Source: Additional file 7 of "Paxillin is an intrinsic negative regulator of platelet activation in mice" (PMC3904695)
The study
The authors transplant mouse bone marrow cells carrying a lentiviral shRNA against paxillin, plus GFP driven by a platelet promoter, into irradiated mice, and test how paxillin-knockdown platelets behave in vitro and in vivo.

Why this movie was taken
It is the knockdown half of a pair; the other movie shows a mouse with control-shRNA platelets. A mesenteric arteriole of an anaesthetised mouse is filmed by resonance-scanning confocal microscopy. Injected hematoporphyrin produces reactive oxygen species under laser irradiation. Red: Texas Red-dextran (70 kDa), injected into the blood. Green: DyLight 488 anti-CD42b, labelling platelets; transduced platelets also carry GFP. Blue: Hoechst 33342, nuclei. These colours are inferred from the methods, as the caption gives no key. Single panel. Scale bar 10 µm. The printed clock runs from 00:00:00:10 to 00:08:17:22; its units are not stated, so real time is unsure.

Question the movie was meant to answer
What do platelets and blood flow in the vessel do during laser irradiation, where and when?

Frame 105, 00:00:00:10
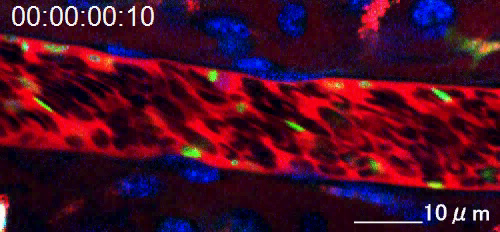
This mesenteric arteriole is open and perfused, and no thrombus is visible in this plane. Dextran-labelled plasma fills the roughly 15 µm lumen from wall to wall. The packed dark bodies are mostly erythrocytes, which exclude the dextran; their oblique, stretched outlines suggest fast flow sheared by the scan, though one frame cannot prove movement. CD42b/GFP-positive platelets are single and scattered. Several lie near the wall, where erythrocytes normally push platelets in flowing blood; whether any are attached is not yet clear. Elongated Hoechst-stained nuclei along the margin probably belong to endothelial or mural cells, and rounder ones to surrounding tissue.

Healthy endothelium keeps platelets quiet with nitric oxide, prostacyclin and an intact surface. Here, laser-excited hematoporphyrin will generate reactive oxygen species, expected to disturb that barrier. In other work, platelets then tether through GPIb (CD42b is GPIbα), activate, and use integrin αIIbβ3 to hold on and bind one another. Paxillin is an adaptor linking integrins to signalling and the cytoskeleton, so its knockdown could alter how readily platelets adhere, aggregate and obstruct flow. Because GFP and anti-CD42b overlap spectrally, this signal alone cannot separate knockdown platelets from untransduced ones.

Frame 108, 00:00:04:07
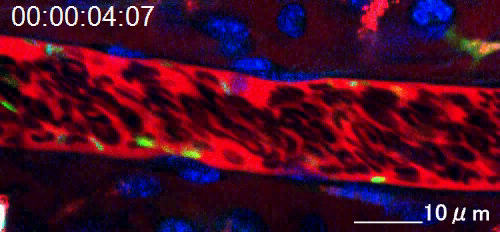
Blood keeps flowing and no thrombus has formed, but at least one platelet now appears to be attached to the arteriole wall. It stays at the lower wall, beside a bulging nucleus, while the erythrocytes around it are replaced. Another near the upstream end of the upper wall (if flow runs rightward) also holds its place after the first moment. Such single tethers could begin with GPIb and be stabilised by αIIbβ3, but the frames cannot tell which bond is acting, or whether these two platelets lack paxillin.

Most other platelets come and go; a pair at the upper wall has gone by the end, so adhesion is still rare and no aggregate is growing. A faint Hoechst-positive body shifts about 2 µm rightward along the upper wall, far less than freely flowing cells would travel, perhaps part of a rolling leukocyte. The lumen keeps its width and no clear new dextran leak appears, so any oxidative injury has not visibly opened the barrier.

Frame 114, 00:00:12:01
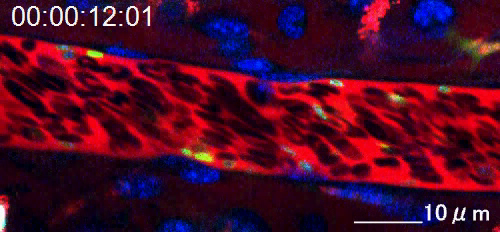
The arteriole remains well perfused, while a few cells interact with its wall under flow. The platelet by the bulging lower nucleus is not firmly arrested, as I implied: it creeps about 2 µm rightward as erythrocytes stream past. Repeated making and breaking of GPIb bonds could allow this, though sliding on weak integrin contacts is also possible. The upstream platelet on the upper wall has gone, so its hold was only brief.

A different platelet, farther downstream on the upper wall, appears early and then barely moves, suggesting firmer adhesion. A second platelet lies against the creeping one only at the end, so it may just be passing; no aggregate is established.

The Hoechst-positive body advances a further 3–4 µm along the upper wall and now sits within a dark, dextran-excluding cell, strengthening the case for a rolling leukocyte, probably on selectins. Its direction, shared with the creeping platelet, supports rightward flow. The lumen is neither narrowed nor visibly leakier.

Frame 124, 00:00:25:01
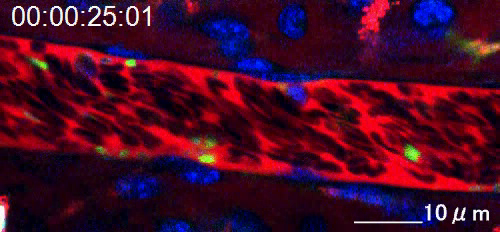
The arteriole still has no thrombus, but two platelets now hold the wall much more steadily. The one by the bulging lower nucleus, which had been creeping, drifts less than 1 µm while the erythrocytes around it are replaced. This fits a shift from short-lived GPIb tethering toward stable, probably αIIbβ3-supported adhesion. Neither platelet's paxillin status is known. Several fainter platelets appear just lumenward of the lower one, but their arrangement keeps changing, so they are passing or loosely interacting rather than building a stable aggregate.

On the upstream upper wall, a platelet is held about 5 µm beyond where one lay at the start; it either slid there and stopped or is a new arrival. No upper-wall platelet keeps its starting place, so the firm adhesion I suggested there was overstated.

The leukocyte rolls about 5 µm further along the upper wall without arresting. The endothelium shows no new dextran leak, and the lumen is not narrowed, so adhesion remains local and does not obstruct flow.

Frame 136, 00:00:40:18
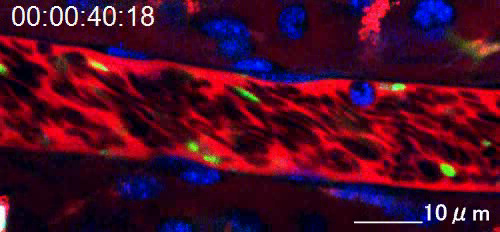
Platelet adhesion stays dynamic: platelets gather on the wall and are lost again, and no aggregate endures. On the upstream upper wall, the platelet I called steady is joined by at least one other, making a small cluster that shifts downstream. By 00:00:38:00 the cluster has gone, so that hold was temporary. Shear probably broke weak platelet-wall or platelet-platelet bonds, as poorly reinforced integrin contacts would allow, though control vessels may shed platelets too.

Downstream on the same wall, another platelet translocates in shrinking steps, about 2, then 1, then 0.5 µm, trailing fainter CD42b/GFP signal. This fits GPIb-mediated slowing toward firmer integrin adhesion. By the bulging lower nucleus, the resident platelet creeps under 1 µm, and a neighbour just upstream holds its place over the last two views.

The leukocyte rolls about 10 µm, then slows sharply; arrest is possible but unproven. Changing erythrocyte patterns, unchanged lumen width and no new dextran leak show that flow and barrier persist.

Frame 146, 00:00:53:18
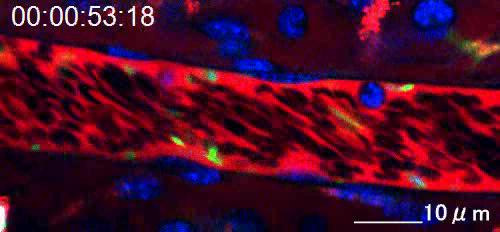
Platelets now make a lasting contact with one another, though flow remains open. By the bulging lower nucleus, the upstream neighbour slides nearly 3 µm downstream, reaches the resident platelet by 00:00:44:15 and stays with it. Such pairing fits αIIbβ3-fibrinogen bridging, perhaps after GPIb-mediated sliding, but neither bond is visible and both cells' paxillin status is unknown. Another platelet arrives just upstream at the end; whether it joins is open. Farther upstream, a dim CD42b/GFP-positive platelet holds the lower wall from 00:00:44:15.

The leukocyte creeps steadily, about 1.5 µm in all, so it did not arrest. The platelet just ahead of it moves at nearly the same rate, correcting my suggestion that it was settling into firm adhesion; the two may be physically linked or simply have similar weak holds. A fainter Hoechst-positive body creeps along the upstream upper wall, probably a second leukocyte partly outside the plane. Nearby platelet arrangements keep changing, so no upper-wall aggregate is established. The lumen is not narrowed and no new dextran leak appears.

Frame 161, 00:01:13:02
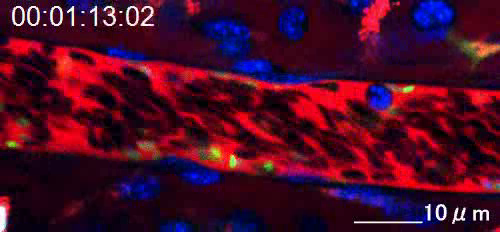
The lower-wall adhesion site is now recruiting platelets slowly, but flow still limits what stays. The resident platelet signal beside the bulging nucleus stays within about 0.5 µm while the surrounding erythrocytes keep changing. The platelet just upstream at the last view was gone by 00:00:57:15, so it did not join. A different platelet slides nearly 2 µm downstream of the resident between 00:01:06:17 and 00:01:10:14, then barely moves, as expected if GPIb-mediated translocation gives way to firmer, probably integrin-supported, adhesion. Another lies between the two only at the end, so a growing row is not yet proven.

On the upper wall, a platelet holds upstream for two views and is lost. The leukocyte creeps another 1.3 µm and closes on the platelet ahead, which moves only about 0.2 µm; this weakens my suggestion that they are linked or similarly held. The second, fainter leukocyte creeps about 1 µm along the upstream upper wall until about 00:01:09 and is then no longer distinct, so it probably left the plane or detached. The lumen stays open, without new dextran leak.

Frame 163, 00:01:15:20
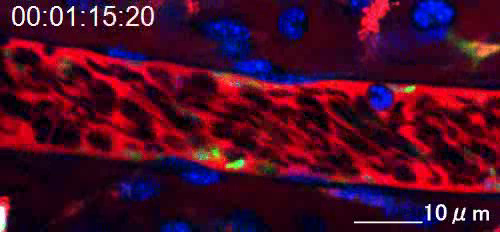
The lower-wall site keeps one recruit but may be losing another, so the row of platelets is still unstable. The platelet that arrived between the other two remains about 3 µm downstream of the resident. It shifts only about 0.6 µm, mostly toward the wall, and now lies along it rather than standing across the lumen. Flow probably tipped a tethered cell over, enlarging its contact and reducing drag. Spreading by integrin-driven cytoskeletal change, in which paxillin could act, is possible, but one change of outline cannot show it.

The platelet farthest downstream fades to a dim trace, so the firmer hold I suggested is in doubt; it may have detached or tilted out of the plane. Faint CD42b/GFP signal lies just upstream of the resident, perhaps a passing platelet.

The leukocyte and the platelet ahead of it each move only about 0.2 µm. Erythrocytes are replaced throughout the lumen, which is neither narrowed nor newly leaky.

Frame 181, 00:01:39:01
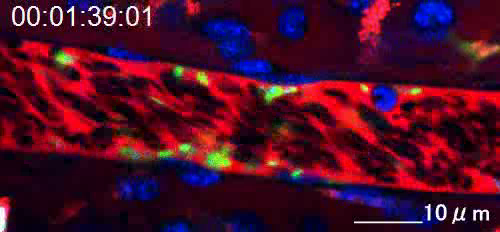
Platelets are now being recruited faster and at several sites, giving the first sustained clustering, still without obstruction. At the resident beside the bulging nucleus, CD42b/GFP signal builds from about 00:01:23:14 into a cluster roughly 4 µm across, with platelets gathering just upstream by the end. This is expected when activated platelets release ADP and thromboxane that recruit others, with αIIbβ3 bridging them. On the opposite wall, a platelet group appears by about 00:01:17 and slides about 7 µm downstream in shrinking steps until it hardly moves, gathering further platelets at its downstream tip as it slows, as if its grip is strengthening. Another has held upstream since 00:01:23:14.

Adhesion remains incomplete: the recruit slides about 5 µm away from the resident, so its tipping over did not secure it. The platelet beyond it, which I thought might have detached, survived its dim spell, brightening again by 00:01:19, and slides about 4 µm before almost stopping. Weak integrin anchorage could explain this sliding, but knockdown cannot be assigned as its cause. The leukocyte creeps about 0.5 µm; erythrocytes keep streaming, and no new dextran leak appears.

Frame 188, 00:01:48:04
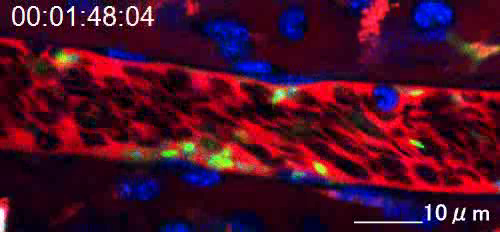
Platelet adhesion is now diverging: the lower-wall cluster holds, while the opposite wall sheds much of what it had gathered. At the resident beside the bulging nucleus, the cluster shifts only about 0.2 µm, and two neighbours just upstream creep less than 1 µm. This fits anchorage spreading among platelets, probably through αIIbβ3 bridges, though the cluster hardly grows and the neighbours need not be bonded to it.

On the upper wall, two platelets slide about 1.4 µm downstream and have left by 00:01:44:07. The group ahead of them briefly extends downstream then, perhaps catching passing platelets, but is smaller by 00:01:45:16. Its core creeps under 1 µm, so the strengthening grip I suggested applies at most to the core. Weak integrin reinforcement under shear could explain this loss; knockdown remains only a candidate cause.

The farthest-upstream platelet stays put, and the leukocyte barely moves, close to arrest. Erythrocytes keep streaming through an unnarrowed lumen without new dextran leak.

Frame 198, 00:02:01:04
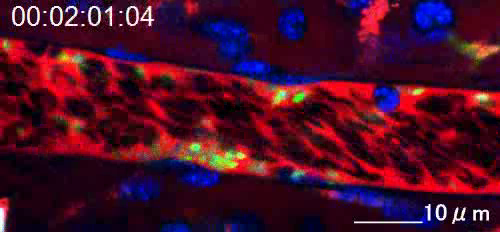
Platelets are accumulating at more than one point on the wall, but turnover continues. On the upper wall, the core of the shrunken group keeps its place and captures a platelet just downstream by 00:01:52:01. The recruit slides about 1 µm by 00:01:57:07, then stays almost still, as if weak tethering had given way to stronger, probably αIIbβ3-supported, contact. Beyond the leukocyte, another platelet holds from about 00:01:54:19, while one farther upstream holds from 00:01:52:01 but is dim by the end.

At the lower-wall site, the cluster remains anchored and gains platelet signal on its lumenal, downstream edge at the end, too recently to call firm. One upstream neighbour creeps about 1 µm and stays; the other slides about 1.5 µm, then is no longer distinct, having either merged or detached. Released ADP and thromboxane could drive this local recruitment, but neither is visible.

The leukocyte is now essentially arrested. Erythrocytes still stream past these small aggregates, and no new dextran leak appears.

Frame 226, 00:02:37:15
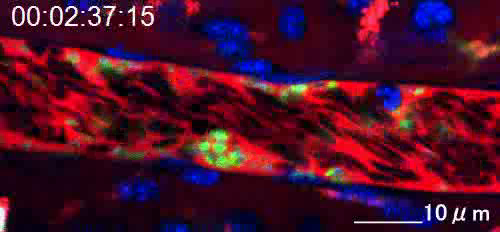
The platelet aggregate beside the bulging lower nucleus is now building into the bloodstream rather than only spreading along the wall. From 00:02:12:24 its lumenal side rises, and by the end distinct rounded platelets form a compact dome about 5 µm high, occupying more than a third of the local lumen in this plane. ADP, thromboxane and αIIbβ3 bridging could drive this recruitment; contraction may help compact it, but rearrangement under flow could too. Just downstream, plasma largely free of erythrocytes suggests a sheltered wake where platelets could linger.

Elsewhere adhesion remains selective. The upper-wall recruit I called firmly bound is gone from its place by 00:02:12:24, so that hold was temporary. Its core neighbour stays, and a platelet about 6 µm downstream holds from about 00:02:15. Upstream, another slides about 4 µm in shortening steps, while the one farthest downstream is lost.

The leukocyte stays arrested, and from about 00:02:35 platelets linger just lumenward and downstream of it instead of passing. Erythrocytes still stream past, without new dextran leak.

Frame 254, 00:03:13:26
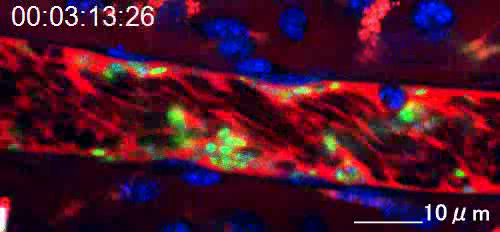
Platelet accumulation is spreading to new sites while the main dome by the bulging lower nucleus stops growing taller. The dome stays about 6 µm high and creeps roughly 1 µm downstream, so its platelets remain bound together, probably through αIIbβ3 bridges, although shear deforms or drags it.

The near-arrested leukocyte, which moves only about 0.5 µm, keeps the platelet group on its lumenal, downstream side throughout. P-selectin–PSGL-1 binding is plausible, but sheltered flow could also hold them there. On the upstream upper wall, the core captures a platelet that then creeps only 1–1.5 µm. Farther down the lower wall, a small platelet group slides about 2 µm and enlarges, and one platelet holds lumenward of it in the last two views.

From about 00:03:07 a platelet group hangs in mid-lumen below the upstream upper-wall cluster and brightens as it advances 1–3 µm per view toward the dome. Free blood cells are replaced between views, so this group must be restrained, perhaps by a strand out of plane or after being shed from that cluster. Erythrocytes keep changing without a lasting change of outline. No dextran plume leaves the wall, although a streak of tissue outside the lower wall starts to brighten.

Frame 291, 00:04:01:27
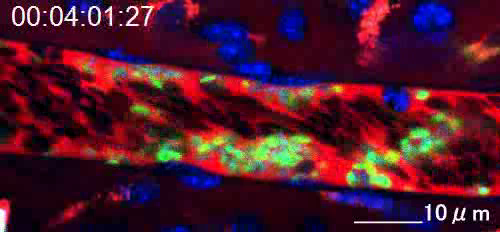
The thrombus gains most of its new bulk in one event: the slowly advancing mid-lumen platelet group lands on the lumenal, upstream side of the lower-wall dome by about 00:03:16. The dome's area in this plane rises from about 30 to over 50 µm² and its height from about 6.5 to 8 µm. Platelets joined beforehand thus add to a thrombus together, probably because αIIbβ3 bridges take hold on contact. Flow then tips the new mass over: by the end the dome is only about 6 µm high but has lengthened from about 8 to 18 µm, its downstream tip advancing fairly steadily. Area grows far more slowly than length after 00:03:20, so stretching contributes as well as recruitment into the lee. Plasma still separates parts of its underside from the wall in this plane.

Farther downstream, the small lower-wall group gains an elongated platelet by 00:03:38:16 and keeps it. Mid-lumen platelets, creeping far more slowly than passing blood, form a loose diagonal row from this group toward the upper wall by 00:03:46:10. They must be restrained, by one another or by out-of-plane attachments.

The platelets beside the leukocyte slide over 3 µm away while it stays arrested. Upper-wall platelets spread into a thin, patchy layer. Erythrocytes still pass; no plume leaves the vessel, but the tissue streak outside the lower wall brightens further.

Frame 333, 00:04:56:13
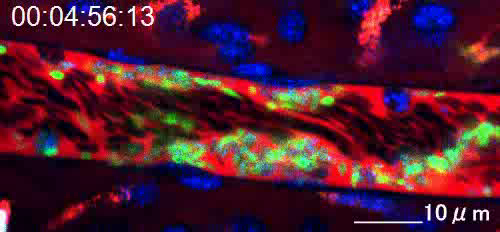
The thrombus is consolidating downstream: the loose mid-lumen clusters join into a nearly continuous strand by 00:04:38:08. Its middle cluster shifts about 5 µm downstream, fastest before 00:04:11:00, as if flow drew the clusters out until platelet-platelet bonds, probably αIIbβ3 bridges, took the load. The strand's lower-wall base thins and becomes patchy, so some tethering may lie outside this plane. Erythrocytes stream above the strand while plasma below is largely cleared of them, suggesting another sheltered pocket.

The dome scarcely grows, but it already slides about 2 µm downstream with its inner pattern intact while wall nuclei stay put, so it is being dragged rather than enlarged; the group just upstream moves about 3 µm, enlarging toward it. Opposite, upper-wall platelets thicken into two mounds, leaving a passage of roughly 4–5 µm past the dome. Erythrocytes still change between views, so the arteriole is narrowed internally but not occluded.

At the upstream lower wall, a newly arrived Hoechst-positive cell, probably a leukocyte, creeps about 4 µm with a platelet beside it, then nearly stops. The earlier leukocyte stays arrested, and no dextran plume leaves the wall.

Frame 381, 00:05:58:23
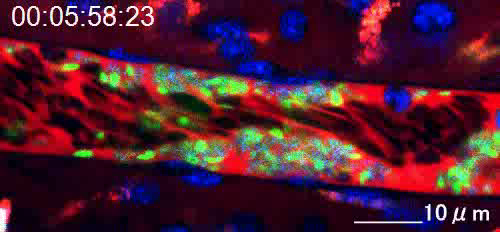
The thrombus is reorganising under flow, and a leukocyte driven through the narrowing disturbs it. The leukocyte near the upstream lower wall creeps until about 00:05:11, then lets go, speeds up and crosses the narrowing at about 00:05:33–00:05:43, so its near-stop was temporary and the passage still carries fast flow. It runs into the distal strand at about 00:05:46, climbs over it and leaves the view by about 00:05:56. The strand had been creeping, by under 3 µm; within about 10 units of clock time after contact its lower base shifts about 2–3 µm and its upper face about 4 µm. The cell's push, or the blood it deflects, is therefore a likelier trigger for that step than weak anchorage alone, though timing is the only evidence. A plasma gap now separates strand from dome.

The dome slides almost 3 µm as well as lengthening, and the group just upstream slides with it. Opposite, the first mound slides about 7 µm and the second about 4 µm, so they thicken and nearly merge, but roughly 4–5 µm of passage remains and erythrocytes still change between views. Platelets lying along the upstream lower wall mark new adhesion. The upper-wall leukocyte stays arrested, without a dextran plume.

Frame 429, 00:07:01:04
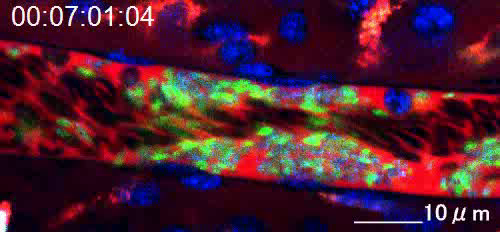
The thrombus is shifting downstream more than it is closing the vessel. The dome slides roughly 2.5 µm while nearby wall nuclei stay put, so tissue drift is not the cause. The group just upstream moves only about 1 µm, so a plasma gap opens at their base, although platelets later rejoin across its lumenal side. Platelets within each mass thus hold together better than the masses hold to the wall or, for a time, to each other. Weak integrin-cytoskeleton coupling could permit this, as could greater drag on a tall thrombus; knockdown cannot be singled out. The dome scarcely gains height, and its tail narrows the gap to the nearly stationary distal strand.

Opposite, the small upstream group slides about 3–4 µm into the mounds, which themselves move about 5 µm. Platelets reach across the lumen more than once without holding: a tall column stands on the dome at about 00:06:21, dim platelets nearly bridge the narrowing's mouth at 00:06:29:28, and the distal mound sags almost onto the dome at about 00:06:38–00:06:42 before flow clears it. Farther upstream, one upper-wall platelet creeps about 2.3 µm, whereas lower-wall platelets mostly come and go.

Erythrocytes still pass through a channel about 2–4 µm wide. The upper-wall leukocyte stays arrested, and no clear new dextran leak appears.

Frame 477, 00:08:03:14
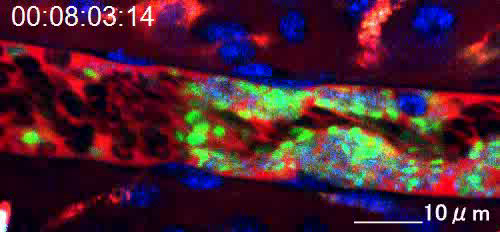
The thrombus now nearly plugs the arteriole, and blood upstream appears to slow. From about 00:07:27, platelets arc across the narrowing's mouth between the two walls, and the loose bridge persists with gaps, unlike the earlier short-lived links. Upstream erythrocytes lose some of their stretched, aligned outline and look rounder and packed, as expected when flow falls; lower shear should let αIIbβ3 bridges form more readily. Their pattern still changes between views, so complete arrest is not shown.

Once the mouth is bridged the masses slip faster: the dome moves about 6–7 µm and the first opposite mound about 9 µm in this interval, while nearby wall nuclei stay put. Pressure against the plug could drive this where wall anchorage is weak. A dark wedge, free of dextran and platelets, opens between the dome's upstream end and the wall by about 00:07:30 and moves downstream with it; this may be endothelium lifted by the dragged thrombus or erythrocytes trapped beneath it. Dome platelets nearly touch the upper mound around 00:07:32:09–00:07:42:20, then a thin channel reappears.

The upper-wall leukocyte moves about 2 µm, mostly between 00:07:32:09 and about 00:07:47, so its arrest was not permanent; advancing platelets may have pushed it. No clear new dextran leak appears.

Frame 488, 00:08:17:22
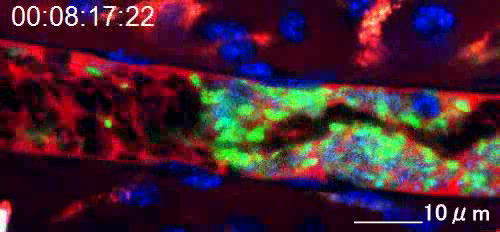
The platelet plug compacts and keeps sliding downstream at the end of the movie, so the arteriole is nearly but not provably occluded. Platelets that formed a loose arc now pack together almost from wall to wall, probably through αIIbβ3 bridges. The plug's front and the dome shift about 3–4 µm while wall nuclei stay put. The embedded leukocyte moves only about 2 µm, so the upstream part is being pressed into what lies ahead. Wall anchorage still yields before platelet-platelet cohesion does; paxillin loss could contribute, but only the control could show it.

A Hoechst-positive body, probably a leukocyte, meets the plug's upstream face by 00:08:06:02, then becomes hazier among platelets, perhaps incorporated or leaving the plane.

Erythrocytes crowd against the plug and fill a 2–3 µm channel behind it. Their patterns still change, and oblique streaks return at 00:08:11:07, so the slowing I inferred is not steady. No new dextran leak appears.

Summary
This arteriole starts perfused and free of thrombus (00:00:00:10). Laser-excited hematoporphyrin presumably injures the endothelium oxidatively, and platelets respond in stages. At first they tether singly, creep and detach, as expected of GPIb bonds without firm integrin support. A platelet pair forms beside the bulging lower nucleus (00:00:44:15), and sustained clustering follows (00:01:23:14–00:01:39:01). Recruitment, probably through ADP, thromboxane and αIIbβ3 bridges, builds a dome by 00:02:37:15. A slowly moving mid-lumen platelet group then lands on it (about 00:03:16), and flow tips and stretches the mass to 18 µm by 00:04:01:27. Opposite, platelets form mounds, leaving a passage of about 4–5 µm (00:04:56:13).

From 00:04:01:27 onward the platelet masses slide as they grow. The dome creeps 2–3 µm between successive notes until 00:07:01:04, then faster once platelets bridge the narrowing (about 00:07:27), and a compact, nearly wall-to-wall plug ends the movie (00:08:17:22). One leukocyte rolls, nearly arrests, then moves with the mass; a second shoots through the narrowing and jolts the distal strand (about 00:05:46). Erythrocytes keep changing, with intermittent apparent slowing.

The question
Partly answered. Platelets adhere first beside the bulging lower nucleus and intermittently on the opposite wall (00:00:53:18, 00:01:48:04). They then grow from both walls and extend downstream (00:04:56:13), and finally pack the mid-vessel lumen (00:08:17:22). Blood flows freely early and passes through a narrowed channel later. From about 00:07:27 it probably slows upstream, unsteadily; full occlusion is not shown. One optical plane may hide open paths, distinct images come only about every two units of clock time, too sparse to measure velocity, and clock units are unstated.

In the paired control clip, platelets also adhere and cluster, but lasting platelet signal reaches only about 55 µm² against about 370 µm² here at the same clock time, and that vessel stays widely open. This single pair cannot assign the difference to paxillin: the control vessel is wider, carries fewer erythrocytes and already holds leukocytes at the start. Replicate vessels and a way to identify knockdown platelets are needed.

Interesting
1. Platelet masses slide far while wall nuclei stay put: the dome about 16–18 µm and one upper mound over 20 µm, against under 1 µm for nuclei, so cohesion outlasts anchorage. In the control clip, two wall clusters tracked over the last two minutes of clock time shift about 1 µm or less, but a lumenal cluster slides about 3 µm, and a small thrombus in an open vessel bears less force. Weak integrin–cytoskeleton coupling to the wall is one guess. The opposite is also possible, because paxillin has been reported to restrain αIIbβ3 activation (PMC4501753), so losing it could strengthen platelet-platelet bonds. Track aggregates in three dimensions in control and knockdown mice at matched size and flow, with and without partial αIIbβ3 blockade.

2. Platelet masses contain mottled signal in the Hoechst channel, although platelets lack nuclei. It nearly doubles from early single platelets to the final plug while CD42b/GFP brightness per platelet area stays level, and it is lower in the control clip, so simple bleed-through fits poorly. Dye uptake or extracellular DNA could explain it; confidence is low, since gains may differ. Use a far-red platelet antibody, single-dye controls and DNase.

3. Dextran-positive patches outside the vessel brighten through the movie, qualifying my repeated "no new leak". One patch above the vessel more than doubles, starting within the first minute; a streak below it brightens mainly at 00:02:37–00:04:56. Nearby tissue hardly changes, plasma dims slightly, and a matching patch in the control clip stays level. Slow leakage with uptake by perivascular cells fits; a focal shift could still explain the streak, and no plume leaves the wall. Compare z-stacks with unirradiated vessels, using dextrans of several sizes and a macrophage marker.

